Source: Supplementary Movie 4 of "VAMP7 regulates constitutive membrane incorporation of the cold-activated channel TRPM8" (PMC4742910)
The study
The authors use TIRF microscopy, which lights only a thin layer next to the glass (characteristic depth 90 nm), together with functional and behavioural tests, to study how TRPM8 reaches the plasma membrane. VAMP7 is a SNARE protein found on vesicles and known to take part in membrane fusion.

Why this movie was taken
It is part of the photobleaching experiments, in which fluorescence in the layer near the glass is selectively bleached and the same area is then followed. HEK293 cells co-express TRPM8-mCherry (red) and VAMP7-GFP (green); overlap appears yellow. Single panel, two colours merged. The paper's general settings are one image every 500 ms at 25 °C, with the two colours recorded in turn 150 ms apart, so a fast object can look displaced between colours. Movies play at 5 frames per s. No clock is printed; the exact bleach frame is not stated. Scale bar 5 µm.

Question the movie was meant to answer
After bleaching, what happens to the red and green signals near the glass, in what form, and how do the two relate?

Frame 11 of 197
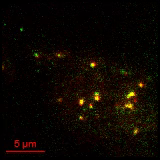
TRPM8 is a cation channel that senses cold only from the plasma membrane, so its supply to the surface helps set how strongly a cell responds. Like other membrane proteins, it is made in the ER and carried outward in vesicles. VAMP7, a vesicle SNARE, is known from other work to pair with target-membrane SNAREs and drive fusion of late endosomal, lysosomal and some secretory carriers. The opening card says this is the recording before the bleach, so what lies beside the glass now is the resting population of channels and SNAREs, the baseline for judging what later returns.

The basal cortex holds more than a dozen discrete carriers over a very dim, diffuse TRPM8 signal that fills the cell's footprint. TRPM8 therefore sits mainly in vesicles here, with little resolvable channel spread through the membrane. Most puncta carry both TRPM8-mCherry and VAMP7-GFP, including two bright clusters that probably contain several vesicles, so much of the visible channel sits on or beside VAMP7 membranes. The overlap is not complete: a few small carriers are mostly TRPM8 or mostly VAMP7. A tiny VAMP7-only speck lies outside the cell's footprint and probably does not belong to its traffic. Some pairs are offset, which could mean neighbouring vesicles or one carrier moving during the 150 ms between channels. Whether any carriers fuse cannot be judged from a single frame.

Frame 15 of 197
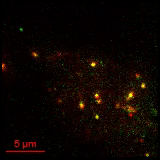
Over about 2 s, carriers bearing both proteins exchange rapidly through the layer beside the glass, while others stay put, probably tethered to the membrane or cortical cytoskeleton. Several double-positive carriers barely move. In contrast, a double-positive one brightens within one frame below the central pair, where only a trace of TRPM8 was visible before. A vesicle rising from deeper cytoplasm would do this, though travel along the glass is also possible.

A carrier near the lower edge leaves within one frame, and a streak about 1.5 µm long lies between its old place and the lower of the two bright clusters, with TRPM8 at the end nearer the cluster and VAMP7 trailing. This is most simply the same carrier running toward the cluster: it has moved about 1.6 µm in 500 ms, and the two proteins' centres lie roughly 0.6 µm apart, as expected at 3–4 µm/s if TRPM8 was recorded second. Several carriers in a row would look similar.

That cluster, which I read as several vesicles, now looks more like a branching, TRPM8-rich tubular membrane.

The diffuse signal has not clearly risen, and no vanishing punctum leaves a spreading cloud, so these disappearances are better read as departures than as fusion.

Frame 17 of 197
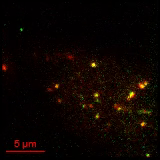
The carriers are now being transported and remodelled along the basal cortex, so some of the turnover comes from movement along the glass. The branching TRPM8-rich membrane draws out into a broken line about 4 µm long within one frame, then leaves a TRPM8-rich remnant while a VAMP7-rich streak with a small TRPM8 spot lies about 3 µm away. This supports the tubule reading. A motor probably pulled part of it along a microtubule, as roughly 2 µm/s is within motor range, but separate carriers passing would look similar.

Toward the upper right, two carriers come to lie side by side without visibly merging. To the left, a carrier brightens in place, as expected if it approaches the glass, and a double-positive one appears below the tubule.

Another carrier at the upper left loses nearly all its signal in 500 ms, leaving a faint residue but no clear spreading cloud; fusion remains unproven. Several carriers still hold position.

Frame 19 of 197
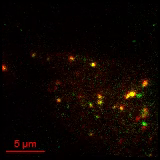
The TRPM8 carriers keep exchanging and rearranging within 1 s, and TRPM8 and VAMP7 sometimes come apart. Near the lower right, a double-positive carrier that had held position now shows VAMP7 almost in place, with weaker TRPM8 about 0.6 µm away. Sudden movement between the two channels could explain this, as could one membrane leaving a neighbour it had overlapped. A VAMP7-only carrier likewise appears beside the brightening elongated cluster. Conversely, the TRPM8-rich spot along the upper cell edge gains VAMP7 overlap, and a new double-positive carrier appears to its left, close to where another had vanished about 1.5 s earlier, so that site at the cell edge is revisited.

The remnant of the branching membrane resolves into a compact carrier and a fainter one about 1 µm away, consistent with retraction or fission. The side-by-side pair becomes one spot, through merger or departure of a partner.

The diffuse TRPM8 signal still shows no clear rise, and no carrier leaves a spreading cloud, so none of these changes demonstrates fusion.

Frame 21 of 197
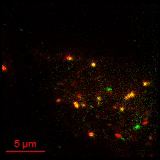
Some TRPM8 carriers are probably hauled quickly along the cytoskeleton beneath the membrane, and that motion may explain much of the apparent separation of channel and SNARE. The VAMP7 spot beside the elongated cluster advances about 2 µm per frame, roughly 4 µm/s, with a TRPM8 spot ahead of it midway. Near the lower edge, a TRPM8–VAMP7 pair shifts about 1.6 µm in 500 ms, again with TRPM8 leading. One carrier holding both proteins would look like this if TRPM8 were recorded second, though the larger gap exceeds what the delay predicts, so separate carriers remain possible. This weakens my earlier suggestion that the proteins come apart.

Elsewhere, a faint carrier along the lower cell margin brightens in place, mainly in TRPM8, as if approaching the glass. A bright double-positive carrier appears left of centre while the central pair dims; it could come from depth or sideways. Several others stay put, and no loss leaves a clear spreading cloud.

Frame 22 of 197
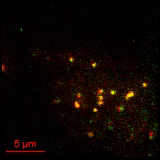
TRPM8 carriers now gather in the central cortex while the fast-moving ones leave the lower right. Where one dim double-positive carrier sat, three now line up about 0.7 µm apart, with a fourth just below. Delivery along a shared microtubule is a reasonable guess, but arrival from depth would look the same.

The VAMP7-only spot to their right is replaced, about 0.7 µm away, by a carrier on which VAMP7 and TRPM8 coincide. If it is the same carrier, it has slowed or paused, which supports motion as the cause of its earlier one-colour look. Conversely, a nearby double-positive carrier now shows TRPM8 about 0.4 µm to one side of VAMP7, as if starting to move, though a faint TRPM8 neighbour had been on that side.

Both widely separated TRPM8–VAMP7 pairs are gone from their positions; a TRPM8 spot near the right margin could be one of them relocated. The lower-edge carrier dims in place without a spreading cloud, and diffuse TRPM8 shows no clear rise, so fusion remains undemonstrated.

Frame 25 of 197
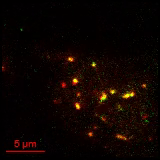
The basal cortex is both receiving TRPM8 carriers and packing them closer together. At the lower right, an elongated carrier enters with TRPM8 about 1.3 µm ahead of VAMP7, moves roughly 1 µm in that direction, then stops, and the two proteins coincide along its length. This is the clearest support yet that channel and SNARE travel together and motion separates them in the image, although the initial gap needs unusually fast movement or a long, flexible carrier.

The central row collapses within about 1 s into one compact double-positive cluster, through tethering, fusion with each other or departure of members. A bright double-positive carrier appears abruptly at the upper left, with a TRPM8-rich neighbour strengthening beside it.

The carrier I thought was starting to move instead fades nearly in place. The lower-edge carrier that dimmed has rebrightened, which fits movement toward and away from the glass better than fusion. No spreading cloud is visible.

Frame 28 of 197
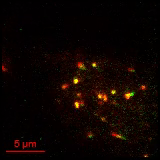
The TRPM8 carriers that packed together now separate again, so crowding at the basal cortex need not end in fusion. Within 500 ms the central cluster dims into a VAMP7-rich and a TRPM8-rich spot, then becomes two double-positive carriers that stay apart. This weakens the merger I offered for its collapse, though replacement by new carriers is possible.

The stopped elongated carrier seems to restart after about 1 s: TRPM8 shifts to one end and VAMP7 trails at the other, fitting stop-and-go motor transport. In the pair to the right of centre, one member keeps VAMP7 but loses TRPM8 while its neighbour becomes TRPM8-richer, perhaps because it moved there between channels.

The carrier along the upper cell edge nearly vanishes, and a double-positive one appears about 1.6 µm away within 1 s, so relocation may explain its loss. The bright carrier that had appeared at the upper left stays put instead, while its TRPM8-rich neighbour gains VAMP7, probably by a second carrier's arrival. The faint TRPM8 haze nearby was already present, so fusion remains unproven.

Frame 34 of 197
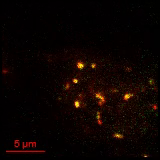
Most TRPM8 carriers now behave as docked or loosely tethered, and channel and SNARE coincide better while they stay put. In the pair right of centre and the TRPM8-rich carrier near the upper cell edge, the two proteins overlap within 500 ms, and both sites stay in place while brightening and dimming, probably by moving toward and away from the glass. The elongated carrier also regains overlap without travelling, so the restart I inferred was at most a brief jerk or stretch.

The two central carriers do not stay apart, as I wrote. They close up, then become a curved chain about 1.7 µm long, suggesting a flexible tubule or linked vesicles. Below it, faint carriers give way within one frame to a string about 1.4 µm long with TRPM8 at its far end, perhaps a tubule being pulled.

The small carrier between centre and right fades in place, leaving a dimmer, slightly broader VAMP7 patch for one frame. Fusion is possible, but retreat fits too, and diffuse TRPM8 does not rise.

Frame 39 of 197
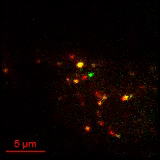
Motor-driven transport relocates TRPM8 and VAMP7 together along the basal cortex, with pauses between runs. The bright double-positive carrier left of centre leaves its site within 500 ms, and a faint VAMP7 patch followed by a TRPM8 streak appears further toward the lower cell margin. The signals are only about 0.5 µm apart one frame later, then coincide in a stationary carrier about 3.4 µm from the start. A run with TRPM8 recorded second explains this, though the first gap is wide for one compact vesicle.

Near the upper edge, a newly arrived double-positive carrier disappears as VAMP7 appears about 1.6 µm away, with TRPM8 roughly 0.9 µm further along nearly the same line, suggesting another run.

The string below centre breaks into separate spots that fade, favouring linked vesicles or fission over one continuous tubule. The central chain also opens into distinct spots, while the large upper carrier stays put and brightens. The diffuse TRPM8 signal does not clearly rise, so these movements do not demonstrate fusion.

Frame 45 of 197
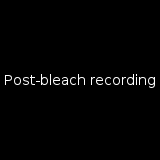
No cell is visible here: the card marks the start of the post-bleach recording, so the loss of every TRPM8 and VAMP7 carrier is an edit, and the time it skips is unknown.

Everything seen so far was the steady-state traffic of channel and SNARE, imaged before the bleach. Over those 14 s, diffuse VAMP7 beside the glass fell by more than half while diffuse TRPM8 fell only slightly, probably because imaging alone bleaches GFP faster; later losses of VAMP7 relative to TRPM8 need this caution. Diffuse TRPM8 in the basal membrane was weak compared with the vesicle pool, although display contrast could exaggerate that.

The real test begins now. If carriers exchange with deeper cytoplasm, bright puncta should return, carrying both proteins if the two travel together. Long-tethered carriers should stay dark. A rising diffuse TRPM8 signal would fit fusion, but also lateral diffusion from unbleached membrane, or fluorescence from carriers too deep or too small to resolve.

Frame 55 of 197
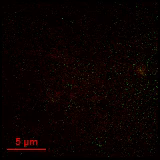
The bleach has erased nearly all fluorescent TRPM8 and VAMP7 carriers beside the glass, so the next bright carrier to appear there most likely brings unbleached protein from elsewhere. None of the bright carriers seen before the card remains, including those that held position. They were probably bleached in place, though some may have left during the skipped time.

The exception is a faint patch about 1 µm wide near the right margin, where TRPM8 and VAMP7 overlap. It could be the first unbleached carrier nearing the glass, still deep enough in the evanescent field to look dim, or an incompletely bleached one. A few fainter, TRPM8-dominated patches left of centre barely exceed the noise and could be residues.

TRPM8 also leaves a very weak haze that still fills the cell's footprint, about twice the level outside the cell, with a weaker VAMP7 haze. It could be residual fluorescence in the membrane, light from unbleached protein deeper in the cell, or recovery already under way. It is the baseline against which any return must be judged; its brightness cannot be compared with the earlier recording, because the off-cell background differs across the cut.

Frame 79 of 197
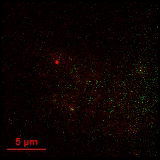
TRPM8 returns to the bleached layer in two forms: as discrete carriers and as a haze that brightens across the whole cell footprint. Over these 12 s the diffuse TRPM8 signal between the puncta rises by about half, and diffuse VAMP7 rises with it, while the level outside the cell stays flat. Channels inserted by fusion, lateral diffusion from unbleached membrane, or carriers and ER too deep or small to resolve could all produce this; partial recovery of the fluorophores themselves might add to it.

The first bright carrier appears left of centre within 500 ms, about 10.5 s after the post-bleach recording starts, and it carries TRPM8 and VAMP7 together. It stays for at least 1.5 s, shifting by about 0.6 µm at the end, when VAMP7 nearly disappears for one frame and leaves TRPM8 alone; movement between channels or approach to a neighbouring site could explain that loss. An abrupt bright start with both proteins fits an unbleached carrier reaching the glass.

Weaker carriers already visit briefly from about 1 s, some with one protein visible and some with both, and one below left of centre comes, goes and is followed by another within about 1 µm. The patch near the right margin stays put without brightening, so it is probably a residue rather than an arriving carrier.

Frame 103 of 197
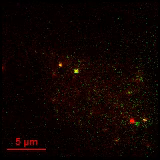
TRPM8 keeps returning to the bleached layer in discrete carriers, several of which bring VAMP7 with them, so unbleached channel and SNARE probably share a vesicle supply outside that layer. The carrier at the upper left shows VAMP7 again 500 ms after it seemed to lack it, so that absence was momentary. Near the centre, a faint double-positive carrier gives way within 1 s to a bright one about 0.5 µm away, first with TRPM8 slightly ahead, which then holds position for over 5 s. Approach followed by tethering fits, and the near-complete overlap while still is stronger evidence of shared membrane than a passing coincidence.

Other visits are briefer. A bright double-positive carrier appears at the upper left within 500 ms, moves outward by about 0.8 µm over 1.5 s with TRPM8 ahead at the end, and is gone in the next frame. The ring of membrane around its last position does not brighten, so departure is likelier than fusion.

At the lower right, TRPM8 and VAMP7 arrive about 0.7 µm apart, beside a small double-positive carrier. One fast carrier or two neighbours would explain this.

The diffuse TRPM8 haze continues to rise, to nearly twice its first post-bleach level, and diffuse VAMP7 follows. It gains in similar proportion at the cell's edge and in its core, which is not what slow refilling from the margins alone predicts. Insertion across the basal membrane or a recovering pool of unresolved carriers would fit; the movie cannot separate them.

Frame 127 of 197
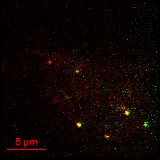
The bleached cortex keeps gaining unbleached TRPM8 carriers, and most bring VAMP7: roughly eight puncta are now present at a time, against fewer than one just after the bleach. The separated pair at the lower right becomes one bright double-positive carrier at the TRPM8 position within 500 ms, favouring a single fast carrier that stopped. It holds for about 7 s with a slow drift, then moves roughly 1.6 µm in about 2.5 s and stops again, both proteins together throughout; this shared movement is good evidence that channel and SNARE ride the same membrane.

Two more double-positive carriers appear abruptly lower down. One stays put for over 9 s, probably tethered. The other holds for 4 s, then shifts about 1.7 µm within 500 ms with TRPM8 about 0.9 µm ahead of VAMP7, and both coincide at the new site one frame later: a run caught between channels. The central carrier has now held its site for over 17 s while fading.

At the upper left, a faint, broad TRPM8 patch becomes a bright double-positive carrier 500 ms later, as expected for a vesicle nearing the glass. It holds for over 3 s; then TRPM8 is lost one frame before VAMP7, without brightening of the membrane around it. Departure between channels explains that order more simply than fusion.

The diffuse TRPM8 haze now levels off at about twice its first post-bleach level, so supply to and loss from this unresolved pool come close to balance.

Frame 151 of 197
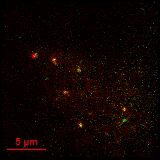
Unbleached TRPM8 still reaches the cortex in carriers shared with VAMP7, and these now split into long-held and mobile groups. The bright lower-left carrier has stayed within a few tenths of a micrometre for some 20 s while dimming, so it is probably tethered. At the upper left, TRPM8 appears alone and is joined by VAMP7 500 ms later as a bright carrier, consistent with arrival between channels. After about 1 s of rest it moves roughly 1 µm outward over 1 s, TRPM8 ahead of VAMP7 along that direction, as outward movement with TRPM8 recorded second would look.

The lower carrier that had made the run keeps both proteins, its VAMP7 fluctuating, until it disappears within 1 s. At almost the same moment the small carrier at the right margin, mostly VAMP7 for several seconds, shows TRPM8 alone, then both, then vanishes. The changing balance fits motion between channels or successive carriers. A faint carrier left of centre brightens, probably approaching the glass.

Neither loss leaves a spreading cloud, and the diffuse TRPM8 haze now holds its plateau, so individual carriers add nothing visible to it. Delivery to the cortex is supported; insertion into the membrane is still not shown.

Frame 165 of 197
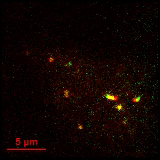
TRPM8 supply to the bleached cortex now comes in a burst: within 500 ms, two bright double-positive carriers appear right of centre where nothing stood, one of them the largest since the bleach. Their brightness suggests unbleached membrane, arriving from depth or from beyond the bleached area. In the larger, about 1.5 µm long, TRPM8 leads toward the right; in the other it leads left. These opposite offsets rule out a simple channel misalignment, and the carrier between them overlaps almost fully. Both do move as their offsets predict: they close on each other by about 0.6 µm each in 500 ms, a little over 1 µm/s, well within motor range, with TRPM8 recorded second.

The overlapping carrier had kept its site for several seconds with a small drift, then brightened sharply, probably by nearing the glass or gaining a neighbour. The lower-left carrier remains held, but dims. At the upper left, the outer carrier leaves early, and its inner neighbour disappears, TRPM8 and VAMP7 offset just before, then a weaker TRPM8-rich carrier occupies nearly the same site. The diffuse TRPM8 haze stays on its plateau, so the burst adds carriers rather than a visible pulse of inserted channel.

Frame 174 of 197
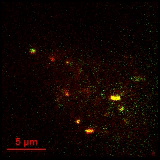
The newly supplied TRPM8 carriers mostly brake and dwell at the cortex. In the longest, channel and SNARE were offset; within 1 s they overlap almost fully about 0.5 µm toward the end where TRPM8 had led, then hold for over 3 s. This supports motion between channels as the cause. The carrier stays about 1.3 µm long at rest, so it is probably a tubule or linked vesicles.

The partner to its right also stops with both proteins together, then leans toward it again with TRPM8 leading, and is gone in the next frame. VAMP7 briefly strengthens beside the smaller held carrier, perhaps as it passes or joins.

At the lower left, TRPM8 appears alone, then as a bright double-positive, elongated carrier 500 ms later, suggesting arrival between channels. As it settles about 1 µm away, the long-held neighbour shifts roughly 0.6 µm within one frame but does not leave, so its tether has slack or can slide. An upper-left site is visited twice. No loss leaves a spreading cloud, and the diffuse TRPM8 haze does not rise beyond its plateau, so insertion remains unshown.

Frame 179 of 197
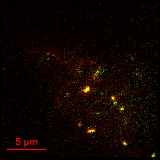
The longest TRPM8 carrier ends its dwell by being drawn out, which suggests a deformable tubule or linked vesicles rather than one rigid vesicle. TRPM8 first extends beyond VAMP7 toward the small held carrier. Within about 1 s of that, a beaded, double-positive string about 1.8 µm long joins the two sites, and by the end it separates into spots. Fission would do this, but vesicles following one track would look similar.

Supply continues: near the centre, a bright double-positive carrier appears within 500 ms and then stays put. Nothing there or nearby leads up to it, so arrival from depth is likely. A streak above it has TRPM8 on the end nearest it, as if another carrier were heading in. At the lower right, TRPM8 appears alone, then with VAMP7 500 ms later, repeating the earlier arrival pattern. The upper-left carrier shows the reverse, keeping only VAMP7 before vanishing, as expected if it left between channels.

The elongated lower carrier remains held. Diffuse TRPM8 does not clearly rise, so insertion is still unshown.

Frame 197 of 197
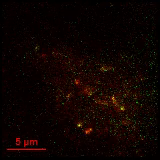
By the end, TRPM8 beside the glass consists of about ten carriers, most shared with VAMP7, over a diffuse haze that has stayed level for half a minute. The bright central carrier holds for about 3.5 s more, then drops within 500 ms to a broader, TRPM8-rich patch that lasts to the end, VAMP7 losing proportionally more. This is the most fusion-like ending since the bleach, but retreat of part of the membrane or breakup fits as well, because the surroundings do not brighten as it drops and no flash or expanding cloud is seen.

The lower-right carrier, held for over 7 s, departs with TRPM8 about 1 µm ahead of VAMP7, consistent with a run beginning. The beaded string shortens, lengthens and rejoins across the same two sites, and another TRPM8-led carrier runs in beside it; this weakens my fission reading and favours a flexible tubule or linked vesicles.

The held elongated carrier's VAMP7 weakens and fluctuates more than its TRPM8, and motion is not the cause because it stays put. GFP bleaching is the simplest explanation; sorting is possible. Its small neighbour, present since about 27 s after the recording resumed, is still in place with both proteins. The movie supports shared vesicular delivery to the cortex; insertion is not demonstrated.

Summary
TRPM8 can sense cold for the cell only from the plasma membrane, so vesicle traffic helps set the supply of channels. Before the bleach, as the opening card states (about 14 s of recording), the basal cortex holds a dozen or more bright carriers, most bearing both TRPM8 and VAMP7, over a weak diffuse TRPM8 signal. Some stay put; others run, stretch, cluster, separate or vanish within 500 ms.

After the bleach and an unknown gap, almost no carriers remain at frame 55. Counting from that frame at 500 ms per frame, weak carriers visit briefly from about 1 s, the first bright one, carrying both proteins, appears at 10.5 s, and double-positive carriers accumulate to about eight at a time by 30–35 s. Supply bursts near 55 s, another bright carrier appears by 61 s, and about ten are still present at 71 s. Alongside them, the diffuse TRPM8 haze across the cell roughly doubles over about 30 s and then levels off, and diffuse VAMP7 rises with it. Carriers probably come mainly from deeper cytoplasm, but entry from beyond the bleached area cannot be excluded.

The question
Partly answered. After bleaching, TRPM8 and VAMP7 return as discrete vesicles or elongated carriers, usually together (frames 76–197), and also as a weak haze over the whole footprint (frames 55–115, time constant roughly 12–15 s). Shared movement and renewed overlap after stopping (frames 103–127 and 164–174) suggest that they often share a membrane, although close neighbours cannot always be separated. Single-protein views occur, but many last one frame and fit motion between channels; VAMP7 also weakens faster than TRPM8 in one held carrier, as GFP bleaching could explain. The haze rises in similar proportion at the edge and in the core, so slow inward diffusion alone explains it poorly. Channel inserted by fusion, membrane or ER mixing, unresolved or deeper carriers, and partial recovery of the fluorophores all remain possible. No single carrier is seen to spread into the membrane, so the movie shows delivery to the cortex but neither proves fusion nor tests whether VAMP7 is required.

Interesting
1. Double-positive carriers alternate runs with stops, with TRPM8 often displaced along the path (frames 25, 39, 118, 164–174). This suggests microtubule motors carrying both proteins. Confidence is moderate: the converging pair moves at just over 1 µm/s as its offsets predict, but other apparent speeds reach 3–4 µm/s and identities could be swapped. Simultaneous two-colour imaging, labelled microtubules and nocodazole would test it.

2. Some TRPM8 carriers stretch into beaded strings that shorten and rejoin (frames 34, 177–197). They may be flexible tubules, possibly endosomal, or linked vesicles. Confidence is low to moderate; earlier tracking of TRPM8 carriers rarely saw fission or fusion among them [PMC2952625]. Super-resolution or correlative electron microscopy, with Rab or sorting-nexin markers, could distinguish these.

3. Carriers can linger far longer than expected without visible fusion: the lower-left one stays within about 0.6 µm from 27 s to the end, some 44 s, whereas earlier tracking gave a dwell time constant of 2.5 s near the membrane [PMC2952625]. Tethering could keep a reserve of channels near the membrane. Dwelling is fairly certain; a reserve is a guess. TRPM8 with an extracellular pH-sensitive tag would reveal insertion, and show how much of the diffuse recovery is truly at the surface; actin or exocyst disruption would test the tether.

